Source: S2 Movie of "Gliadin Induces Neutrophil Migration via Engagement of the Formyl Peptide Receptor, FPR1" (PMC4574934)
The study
The authors examine early immune events in the gut after exposure to gliadin, a component of gluten, with a focus on neutrophils, using living mice and isolated mouse and human neutrophils.

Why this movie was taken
It is the control for the surgery and injection. In an anaesthetised Lys-GFP mouse (C57BL/6 background), a 5 cm loop of proximal small intestine was brought outside the body with its blood flow preserved, injected with about 200 µl of PBS without gliadin, and held still for intravital imaging. GFP (green) is expressed selectively in neutrophils and macrophages. Single panel, probably a wide-field view from the serosal (outer) side. The methods give one image series in Z every 15 s for 3 h; the span of this file is not stated. No clock or scale bar is visible in the first and last frames.

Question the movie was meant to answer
Does the number, position or movement of green cells in the intestinal wall change over time after PBS injection?

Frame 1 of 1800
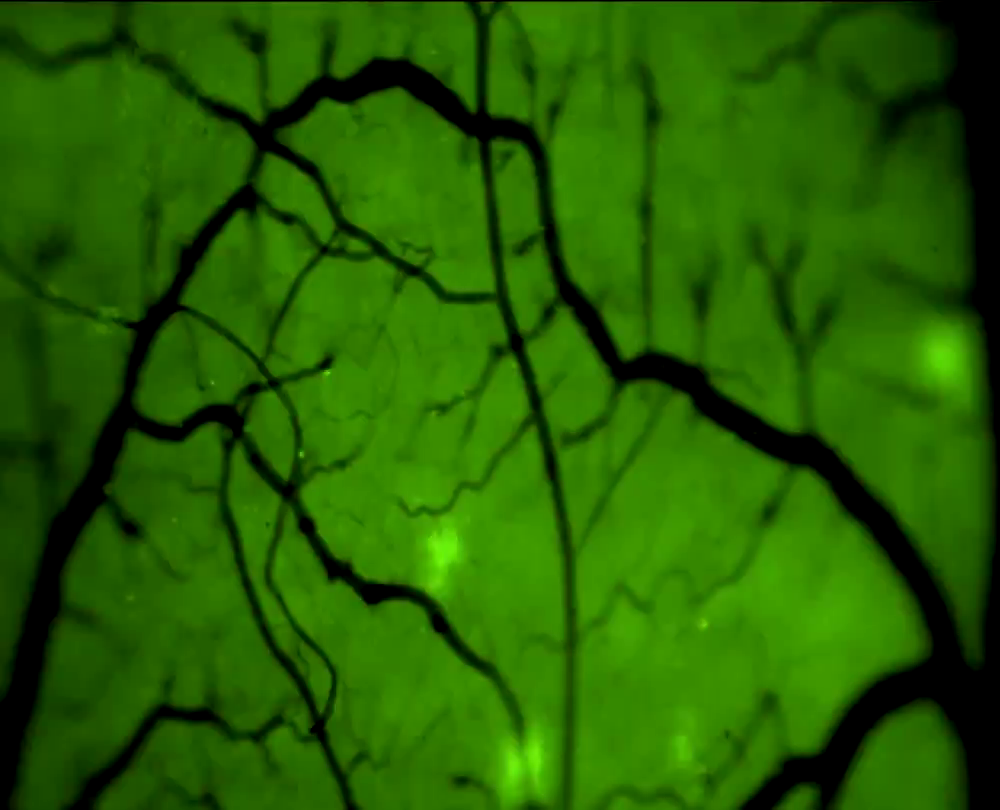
The wall of the small intestine is at rest or only lightly disturbed here, with few GFP-positive cells resolvable and no dense cuffs of them around the vessels. Arteries and veins enter from the mesentery and branch across the wall, supplying the muscle and, deeper, the mucosa. They stand out as dark branches because the plasma is unlabelled and red cells absorb light, so the larger vessels are evidently filled with blood, though one frame cannot prove flow.

Lys-GFP marks neutrophils and macrophages. In other tissues, neutrophils circulate until inflamed venules capture them; they then roll, adhere and crawl out, whereas macrophages mostly stay resident. A few small bright points, some beside thin vessels, are probably single cells or small groups, but GFP alone cannot tell the two types apart. The broad, blurred bright patches could be deeper myeloid clusters, perhaps in lymphoid tissue, or autofluorescent gut contents. The diffuse glow probably mixes out-of-focus GFP cells with tissue autofluorescence, so it is no measure of cell number.

Because PBS carries no gliadin, any later recruitment would reflect surgery, exposure, stretching by the injected fluid or imaging. This frame sets the baseline for that test.

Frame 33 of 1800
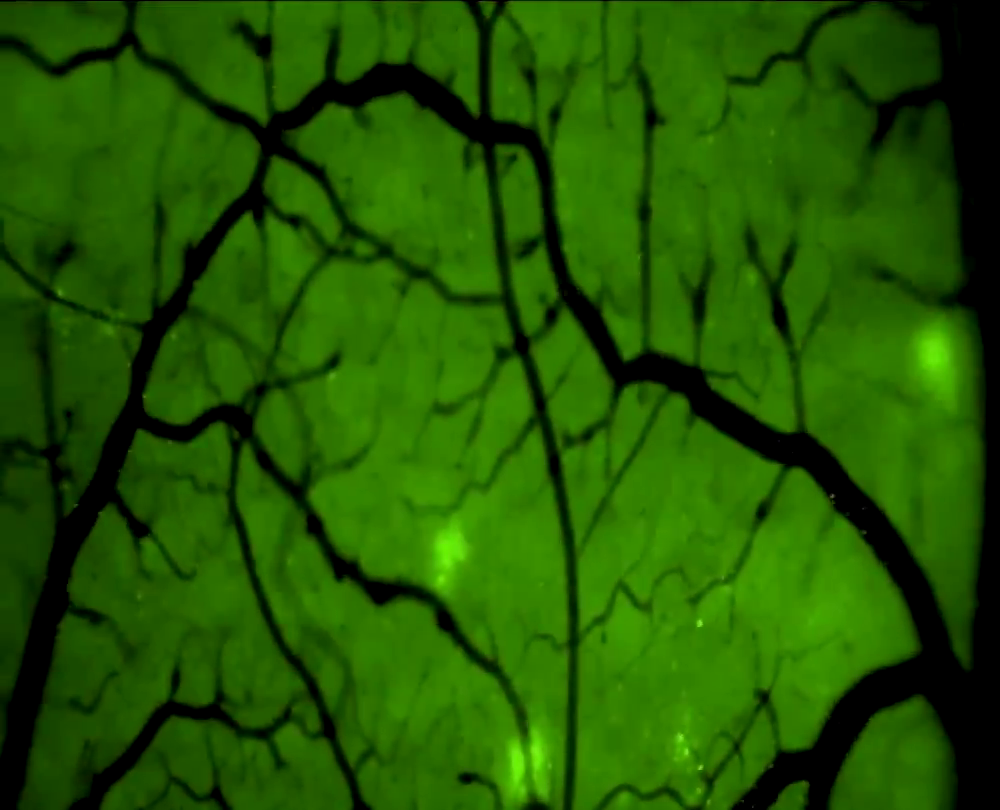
The myeloid cells of the intestinal wall show no convincing recruitment over this interval; what changed is mainly which layer of the wall is in focus. The wall moved slightly relative to the focal plane, probably through breathing, muscle tone or refocusing, so one set of thin looping vessels blurred while fine branches elsewhere sharpened. That fits vessels stacked at several depths, and their fading does not imply that they closed.

The compact GFP-positive spot beside a tortuous small vessel keeps its place relative to that vessel throughout, as expected of a resident macrophage or an arrested neutrophil rather than a cell carried by flow. Near the lower vascular branch, a hazy patch resolves into several bright points, so at least this patch probably contains clustered GFP cells. Their sharper appearance came with the focus change and cannot count as arrival.

A few tiny points appear over the large vessel near the wall's edge only at the end. They could be leukocytes at its near wall, but they must persist to support adhesion.

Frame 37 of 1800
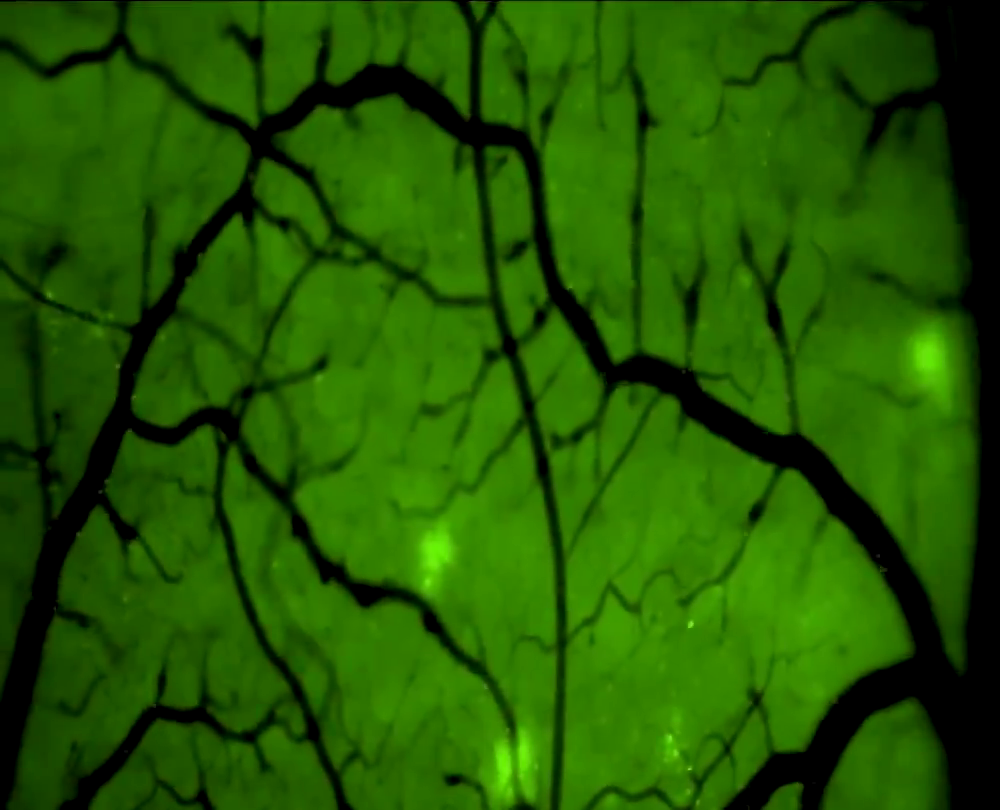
The intestinal wall itself moved over this interval, while its myeloid cells showed no convincing recruitment. Vessels and GFP-positive patches shifted together, but the middle of the field moved further than the side near the wall's free edge. The wall therefore seems to have deformed slightly as well as drifted, probably through smooth-muscle tone, breathing or settling of the loop; these frames cannot separate those causes.

Measured against their neighbouring vessels, the GFP-positive structures stayed put. The patch above the knobbly vessel keeps its small satellite point, and the compact spot by the tortuous vessel moved with that vessel. This supports tissue-resident or arrested cells over freely flowing ones, though the interval may be too short to reveal slow crawling.

The tiny points over the large vessel near the edge did not persist where they were, and others appear farther along it. That weakens the case for adhesion there: they may be passing leukocytes or image noise.

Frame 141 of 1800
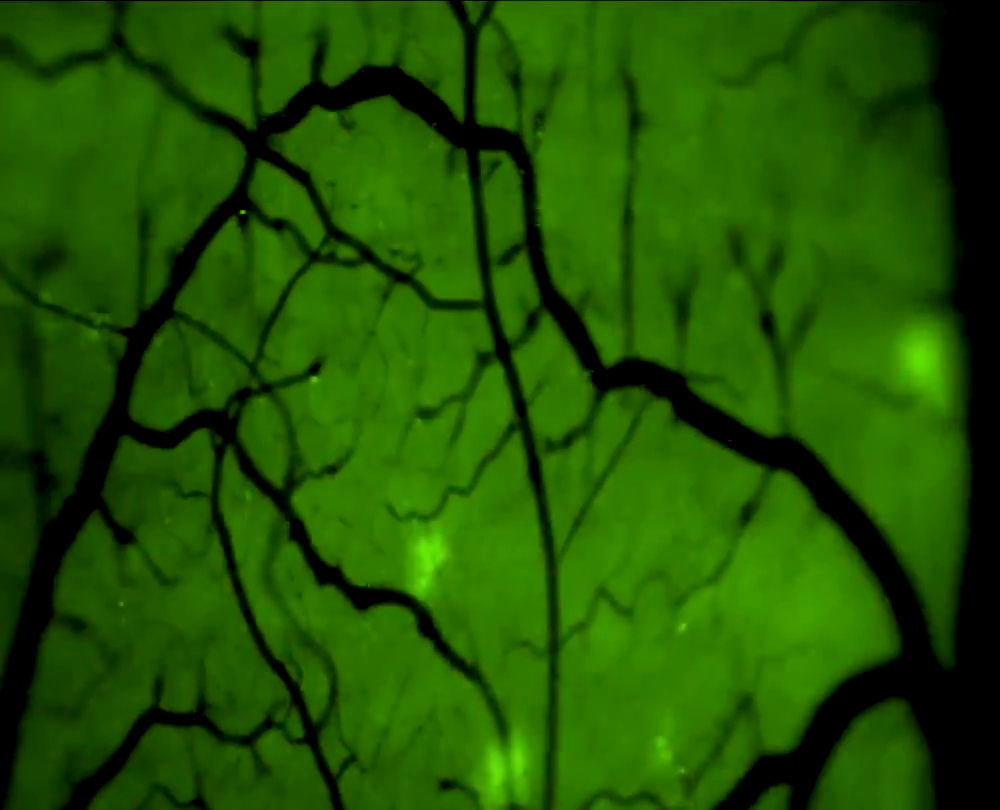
The intestinal wall made several abrupt, reversible movements, while its myeloid cells still show no convincing recruitment. Around frame 76 it sheared, and around frame 112 it shortened by roughly a tenth along the direction toward the free edge; each time it had sprung back within three frames. Movement this fast and reversible fits a brief smooth-muscle contraction or a deep breath better than slow settling. Between these events the side near the free edge lost focus and the fine loops beside the knobbly vessel sharpened, so fading of the edge vessels need not mean less perfusion.

The compact GFP-positive spot by the tortuous vessel holds its place, dimming only as its surroundings blur. Another point stays at the tip of a short side branch in the centre, and a few remain along the thin far-side vessel. These are probably resident macrophages or arrested neutrophils. A bright point at the fork below the arch appears only at the end, so it could be a newly caught or passing cell, or noise.

Points over the large edge vessel keep changing position, further weakening the case for firm adhesion there.

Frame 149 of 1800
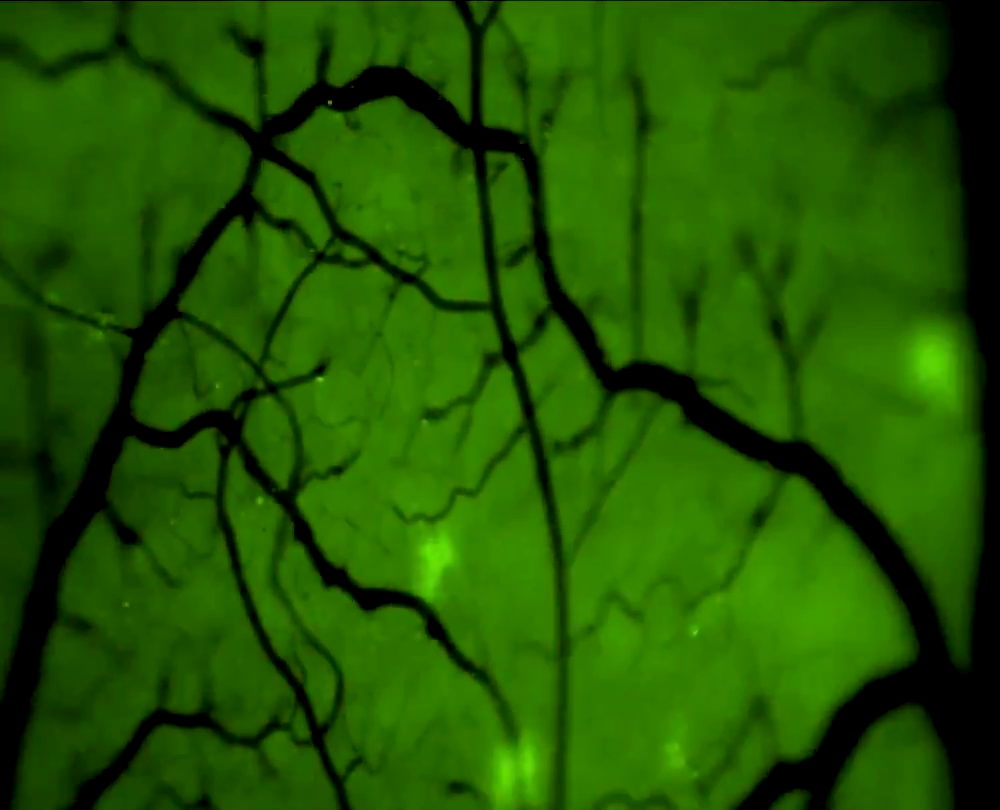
The intestinal wall briefly shortened and then lengthened, with no convincing accumulation of myeloid cells. The arching vessel's fork and the bend nearer the free edge first drew slightly together, then moved apart beyond their starting spacing. A small smooth-muscle contraction and relaxation would fit, though breathing or tilt could do the same. The compact GFP-positive spot by the tortuous vessel faded and resharpened in the same place, so that was focus, not departure and return.

The bright point at the fork did not stay, which argues against firm capture there. Points appear next at the junction above and then on the arch itself, where one remains at the end. One cell rolling along the vessel and pausing could explain this, but so could separate passing cells or noise.

A small point beside the upper part of the knobbly vessel becomes visible and keeps its place. It may be an arrested or resident cell that came into focus; one such cell is not evidence of recruitment.

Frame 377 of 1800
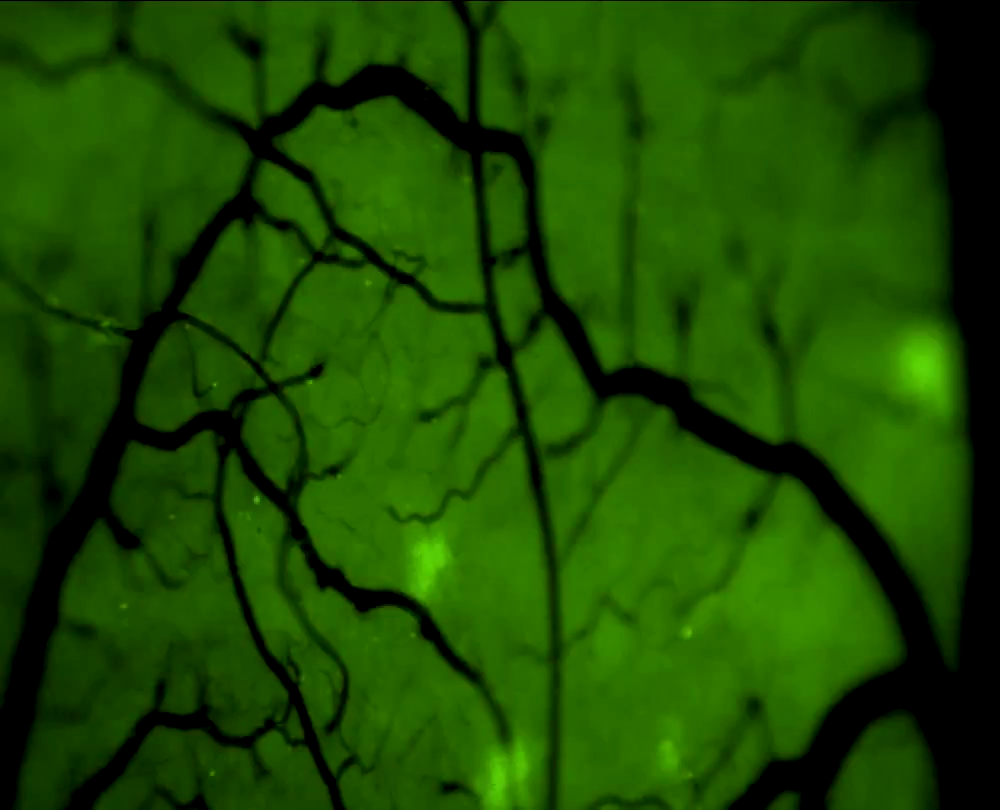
The myeloid cells of the intestinal wall stay largely in place, with no convincing recruitment. The focal plane first moved to another layer and then returned: most vessels and the compact GFP-positive spot by the tortuous vessel blurred, then resharpened in the same arrangement. That reversal argues against the vessels closing or the cell leaving.

While the rest was blurred, one thin looping vessel stood out crisply as it crossed the knobbly vessel. It probably belongs to a more superficial layer, such as the serosa or outer muscle, with much of the branching network beneath. The small point beside the upper knobbly vessel stayed visible throughout, so that cell probably sits near the looping vessel's depth; its persistence supports a resident or arrested cell.

The point on the arching vessel is gone even with the arch back in focus, so it was more likely a passing cell or noise than firm adhesion. After PBS, the wall still shows no growing cuff of myeloid cells around its vessels.

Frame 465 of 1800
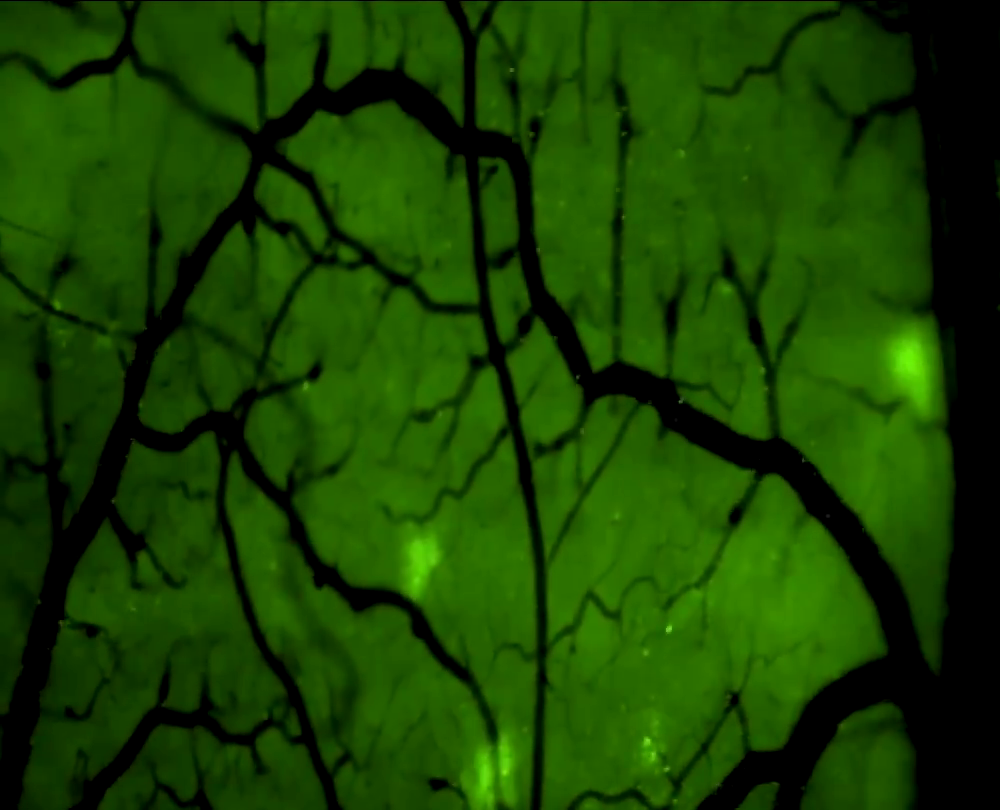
Leukocytes roll along a small vessel near the free edge, although the wall's myeloid cells still show no convincing accumulation. In the straight vessel that joins the large edge vessel near the foot of the arch, GFP-positive points advance in steady steps toward the junction, crossing much of its length within about 20 frames. That orderly, one-way motion excludes noise and suggests that the vessel is a venule draining into the larger one. A brighter point halfway along it stays put while others pass, as an arrested cell would; GFP suggests that the rollers are mostly neutrophils, since macrophages seldom circulate.

The focal plane moved abruptly at the start to the layer carrying these edge vessels. The looping vessel that crosses the knobbly one faded to a broad shadow, which supports its superficial position and argues against closure. The small point beside the upper knobbly vessel was lost with it.

The compact spot keeps its place beside the tortuous vessel, and a fainter neighbour later becomes clear; it could have crawled in or come into focus. The lower patch again resolves into several points. Points along the large edge vessel change position between views, so firm adhesion there remains unsupported.

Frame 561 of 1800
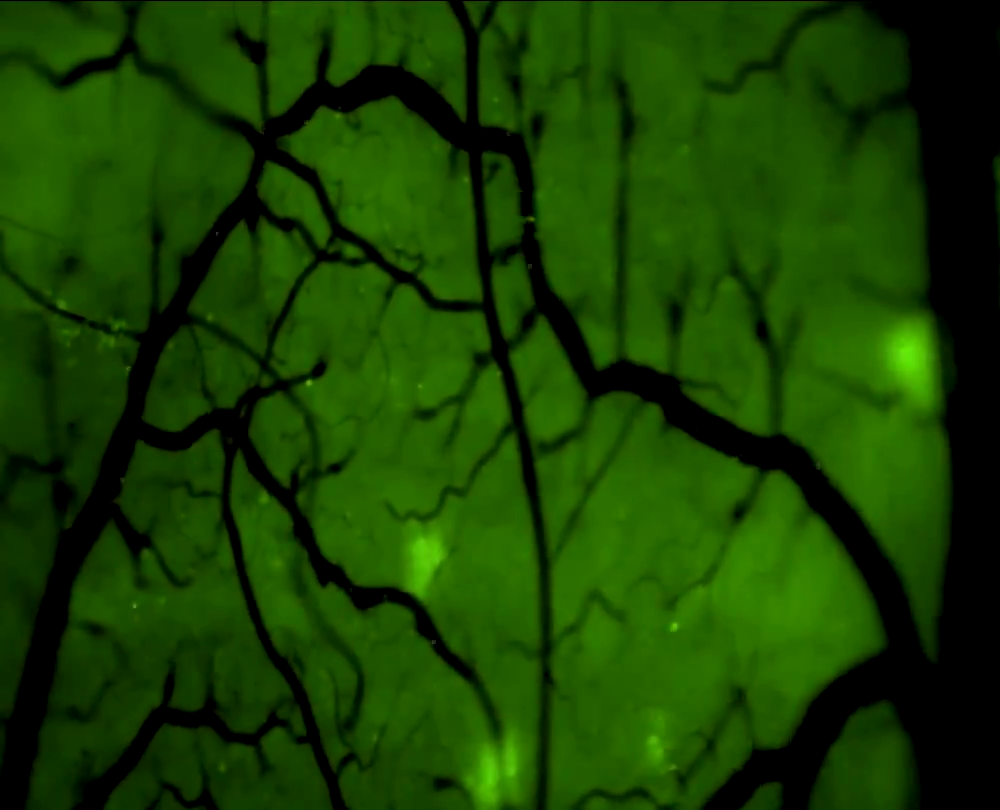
Leukocytes keep rolling, and one that had been held lets go. In the straight small vessel near the foot of the arch, the point that had stayed halfway along its length detaches around frame 478 and moves with several others toward the large edge vessel, reaching the junction by about 490. Adhesion there was therefore temporary. Along the inner margin of the large far-side vessel, other points creep toward the arch at about one pixel per frame, against about eight for the rolling cells. These are probably slowly rolling or crawling leukocytes at its wall.

The group beside the thin far-side vessel looks clearer as focus reaches that layer, but its signal above the surrounding tissue is about what it was in the early frames. It is therefore better explained by unmasking than by local recruitment. The looping vessel narrowed to a defined line, and a point is again visible beside the upper knobbly vessel, supporting a shared, probably superficial depth. The thin far-side vessel appears to cross the large one into this loop.

The compact spot stayed by its tortuous vessel, while its fainter neighbour blurred with that side. Points on the arch's descending limb at the end are probably passing cells.

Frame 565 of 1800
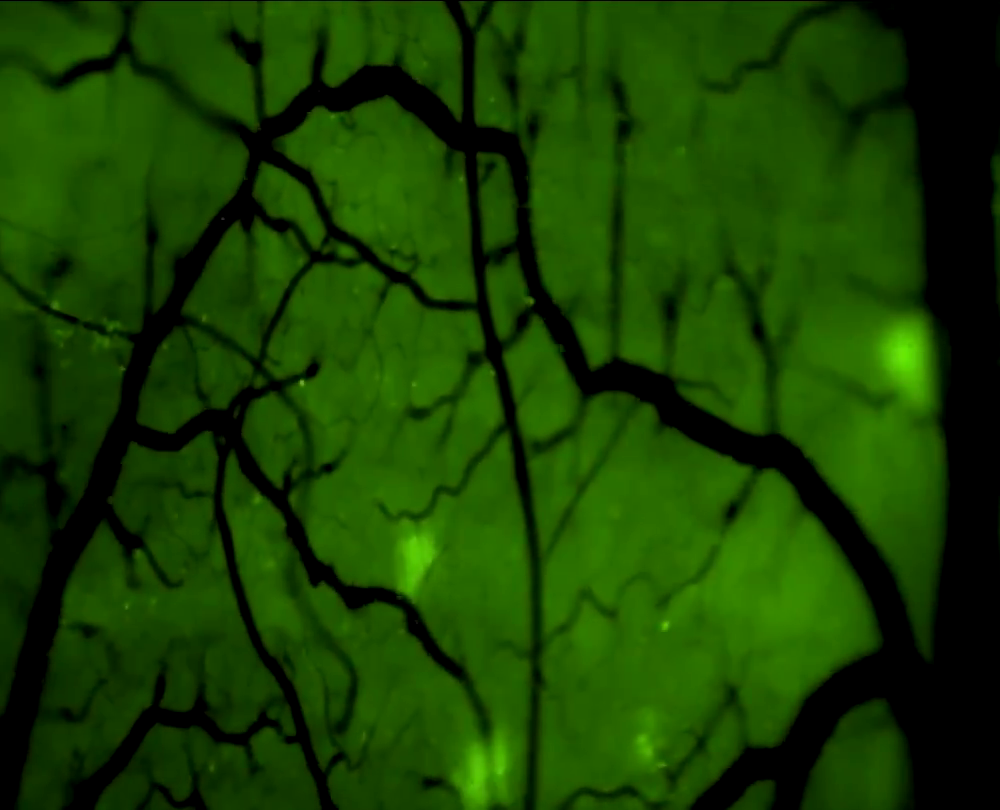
The intestinal wall shifted sideways and sheared slightly, and its myeloid cells show no convincing recruitment. The knobbly vessel and the GFP-positive patch above it moved together, while the crest of the arching vessel and the tissue near the free edge moved much less. Uneven movement like this means the tissue deformed as well as drifted, probably through smooth-muscle tone, breathing or settling of the loop.

The group beside the thin far-side vessel keeps its layout and moves with that vessel, so these cells are held in the wall rather than carried by flow. The compact spot by the tortuous vessel and the point at the short side branch also travel with their vessels.

The points on the arch's descending limb did not stay where they were, and faint points over the knobbly vessel also change position. Passing or rolling leukocytes are likelier than firm adhesion at either vessel, given the rolling seen elsewhere in this wall, but so short an interval cannot show their paths.

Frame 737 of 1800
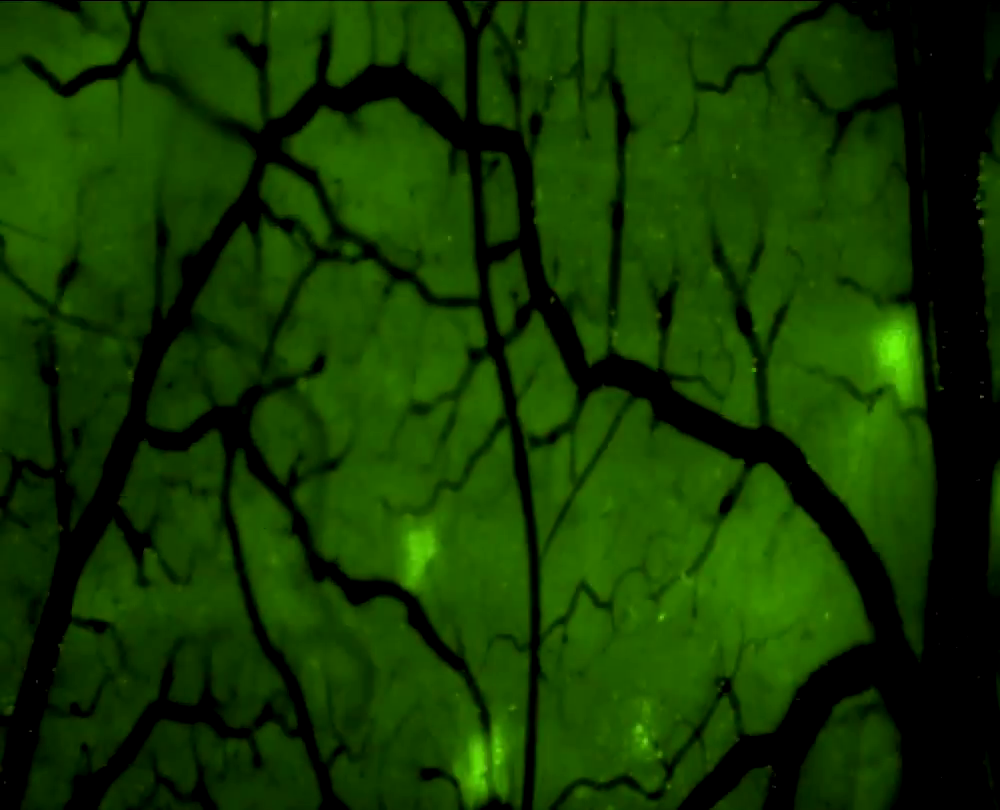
The myeloid cells of the intestinal wall still show no clear recruitment; what changes is the layer seen. Focus first climbs slowly to the looping vessel, then drops abruptly, around frame 733, to the vessels near the free edge. While sharp, the thin far-side vessel runs over the large one straight into the loop, confirming that it crosses. Both blur together at the end, and the grouped GFP-positive cells beside it fade too, as unmasking predicts. The point beside the upper knobbly vessel again sharpens and is lost with the loop, fitting a held cell at that depth.

The point under the central side branch creeps slightly toward the branch's base, too little to prove crawling. The compact spot by the tortuous vessel fades and returns in place, with a point close by that is probably its earlier fainter neighbour. Many more points appear in the newly sharp layer, some beside fine vessels. These could include arrivals, but they appear with the refocus, so only persistence or growth at this depth would suggest recruitment.

The whole wall also shrinks by about 2% along both axes at that jump. So even a change fits altered magnification better than muscle contraction.

